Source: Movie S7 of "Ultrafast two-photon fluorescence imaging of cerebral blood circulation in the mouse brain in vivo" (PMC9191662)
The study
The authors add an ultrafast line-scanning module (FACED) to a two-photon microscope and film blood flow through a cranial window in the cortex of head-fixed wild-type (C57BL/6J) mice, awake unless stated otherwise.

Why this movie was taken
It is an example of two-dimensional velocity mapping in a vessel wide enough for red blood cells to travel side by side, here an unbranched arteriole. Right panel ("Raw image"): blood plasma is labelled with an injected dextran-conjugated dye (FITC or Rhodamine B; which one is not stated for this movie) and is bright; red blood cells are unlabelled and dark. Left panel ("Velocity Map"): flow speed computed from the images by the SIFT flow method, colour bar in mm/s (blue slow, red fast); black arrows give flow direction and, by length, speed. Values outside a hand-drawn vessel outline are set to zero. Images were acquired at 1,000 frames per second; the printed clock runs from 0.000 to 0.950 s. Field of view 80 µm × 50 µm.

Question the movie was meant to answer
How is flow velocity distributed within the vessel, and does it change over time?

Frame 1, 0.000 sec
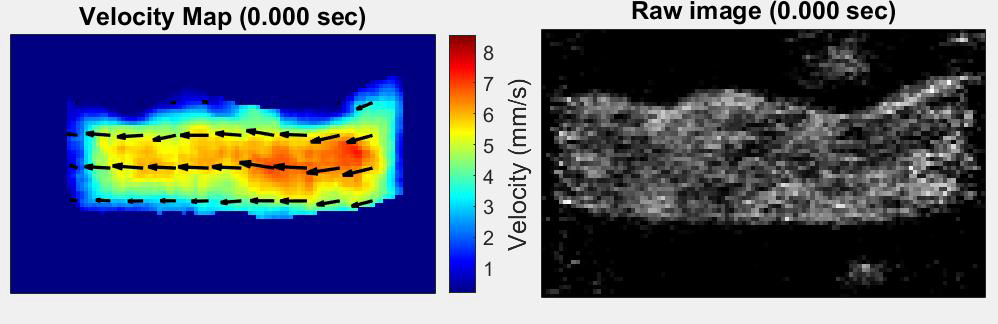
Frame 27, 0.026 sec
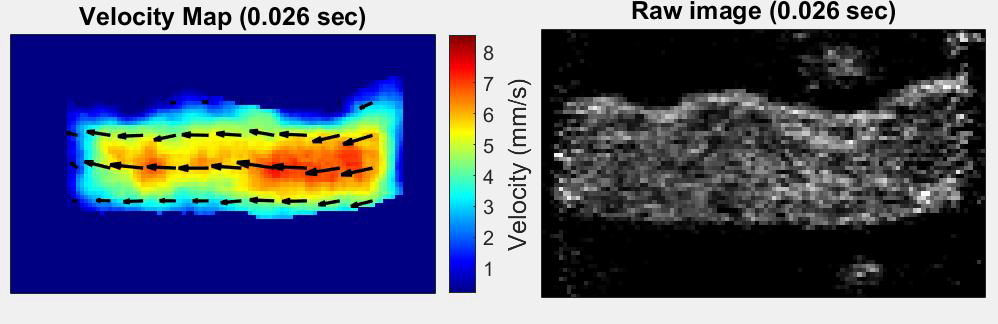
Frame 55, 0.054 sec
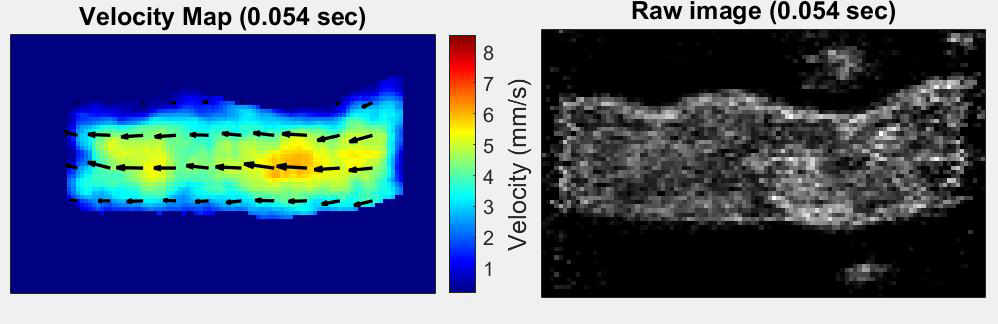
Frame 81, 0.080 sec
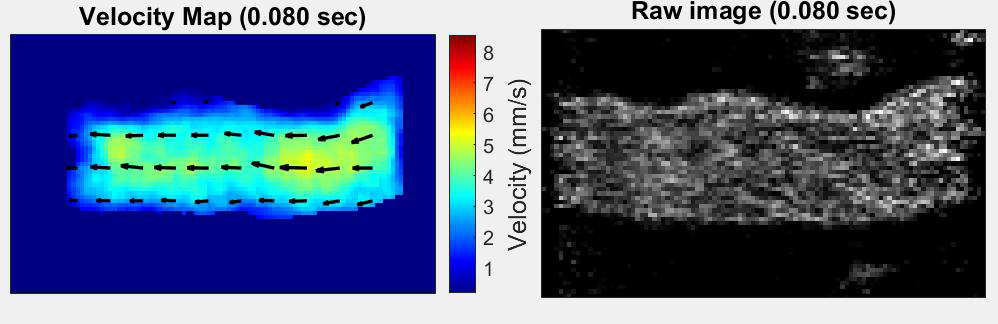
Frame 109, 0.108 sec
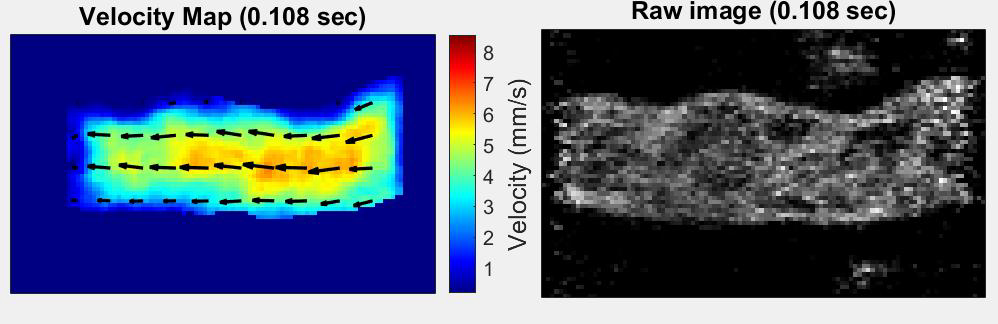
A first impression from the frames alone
The lumen narrows steadily and unevenly by about 7% in under one second, while core speed falls only slightly. Seen: the outer edge of the labelled plasma creeps inward through the kymograph, and the bright rim moves with it. My measurements give about 22.8 to 21.2 µm overall, about 9% at the bulge and 4% at the flare, with mean core speed about 5% lower at the end. Known: spontaneous arteriolar tone usually drifts over seconds, and an optical section sliding off the vessel axis shortens the visible chord. Inference: a round vessel with parabolic flow, first cut through its axis, would lose about 13–14% of in-plane peak speed if drift alone caused a 7% chord loss. The smaller fall leans toward true constriction, but a blunt profile or an off-axis start weakens this test. Uneven narrowing could reflect local differences in smooth-muscle tone. Constriction of this segment alone at fixed flow should raise speed, so the slight fall would need greater resistance elsewhere or lower driving pressure.

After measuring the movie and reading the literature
A brain arteriole narrows unevenly within one second
In one small artery filmed on a mouse's brain, the visible width shrinks steadily by about 6 to 7% in under a second; a real constriction of an ordinary kind is more likely than a slipping optical slice, but the film alone cannot settle it.

This film cannot by itself separate true constriction from a moving optical slice, because there is no depth stack and no second arteriole. What it does show is clear. In the one arteriole filmed, the bright plasma column narrows smoothly from 23.1 to 21.5 um in 0.95 s, in 10 of 10 axial bins and at three thresholds; the bootstrap change is -1.45 +/- 0.02 um. Lumen brightness is constant. Narrowing is uneven: 7-10% at three bulges, 5-6% at two indentations, 2% at the upstream flare, with a displacement pattern that repeats between interleaved halves.

The first reader leaned on flow speed to argue for constriction. That test fails: speed dips and recovers while width keeps falling, and local speed change hardly follows local width change (r = 0.31).

I used two other signs. A slice moving from the axis towards the rim should cut a slanted, blurrier wall. Over 25 axial positions the edges do not blur on average (+0.01 and -0.05 um, sem 0.02), whereas adding the expected blur of about 0.35 um to the early frames raises edge width by 0.09 um; a blur of 0.2 um would be missed, and the upper edge did blur at 6 of 25 positions. Second, 5 of 5 neighbouring features move towards the arteriole, two of them clearly (0.31 and 0.18 um from opposite sides), as tissue pulled by a shrinking vessel would. Against this, the same five change brightness in an ordered way, dimming below and brightening above by up to 28%, and the one nearest the wall hardly moves. Some motion in depth is therefore present. I give real constriction 60% and section change 32%.

As a control, 8 of 8 venule segments in four other movies change by -1.7 to +2.5%: smaller than 7%, but not zero, and none is an arteriole.

The source paper does not comment on the narrowing. Fig. 5E plots this vessel's speed profile over time and the fast band visibly narrows, but it is used to show pulsation; diameters come from time averages.

A 7% fall in a second is not exceptional. Driven pial constriction develops in hundreds of milliseconds and stays within tens of micrometres (PMC9481242), and pial arteries oscillate at 0.1-1 Hz (PMC9941497). If real, this is a finely sampled case of a known kind. That bulges on one wall move further than indentations is a lead from one vessel, weakened by the opposite wall. Cause and smooth-muscle involvement are untested.

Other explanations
1. Optical section sliding or tilting in depth (about 32%). For: ordered brightness change of 5 of 5 neighbours; z shifts of several um are documented in awake mice (PMC7318612); at two positions peak speed fell about 8% where chord fell 3-5% (last three versus first three beats), near a square law; S8 venule width drifts 2.5%. Against: no average blur, neighbour shapes kept; speed recovers while chord falls; at the most downstream position speed rose 10% while chord fell 4% (near the map edge). A smaller slide starting off-axis remains possible; simulation predicts wider edges throughout for it at axial sigma 1.2 um or more, less clearly at 0.8 um.
2. Passive narrowing by falling transmural pressure (about 6%). For: estimated flow falls (area about -14% if round, speed slightly down). Against: width does not follow beat speed or the heartbeat. Pressure not measured.
3. Threshold, bleaching, display or registration artefact (about 2%). Against: three thresholds, flat lumen brightness, opposite wall motions, split-half r 0.97-0.99.
Laser-provoked constriction (74 mW, 1035 nm) is untested and would count as real constriction.

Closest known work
Nearest: PMC9481242 (opened, passages): brief optogenetic stimulation constricts mouse pial arterioles within hundreds of ms, 6.5% with two-photon spots, confined to tens of um. Same size, speed and locality; differs in being driven. Left as new here: a spontaneous-looking case at kHz rate with an axial profile, unproven as constriction.
PMC7556878 (opened, passages): spontaneous arteriole fluctuations in awake mice, persisting after neural silencing.
PMC9941497 (opened, passages): pial artery oscillations at 0.1-0.3 and 0.3-1 Hz, constriction on awakening; one falling slope would look like this.
PMC7318612 (opened, passages): z motion of several um, the artefact rival.
PMC13441978 (opened, passages): FACED 2.0 resolution only.
PMC4188025, PMC7441569, PMC9107702: search abstracts only, not opened.

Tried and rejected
Speed as judge between drift and constriction: r = 0.31 across 8 positions, not discriminating. Lateral sliding of the wall pattern: explains 9% of the upper-wall change. Cardiac wall pulsation: not detected. Threshold-free width: noisy. My earlier statement that venules stay within 1% was wrong once 8 segments were measured (-1.7 to +2.5%). The first S10 and upper S11 measurements failed at clipped edges. Neighbour-shift control: imposed 0.30 um recovered as 0.30, interleaved null 0.00-0.05 um. Searches for axial non-uniformity of spontaneous constriction returned nothing relevant, weak evidence of absence.

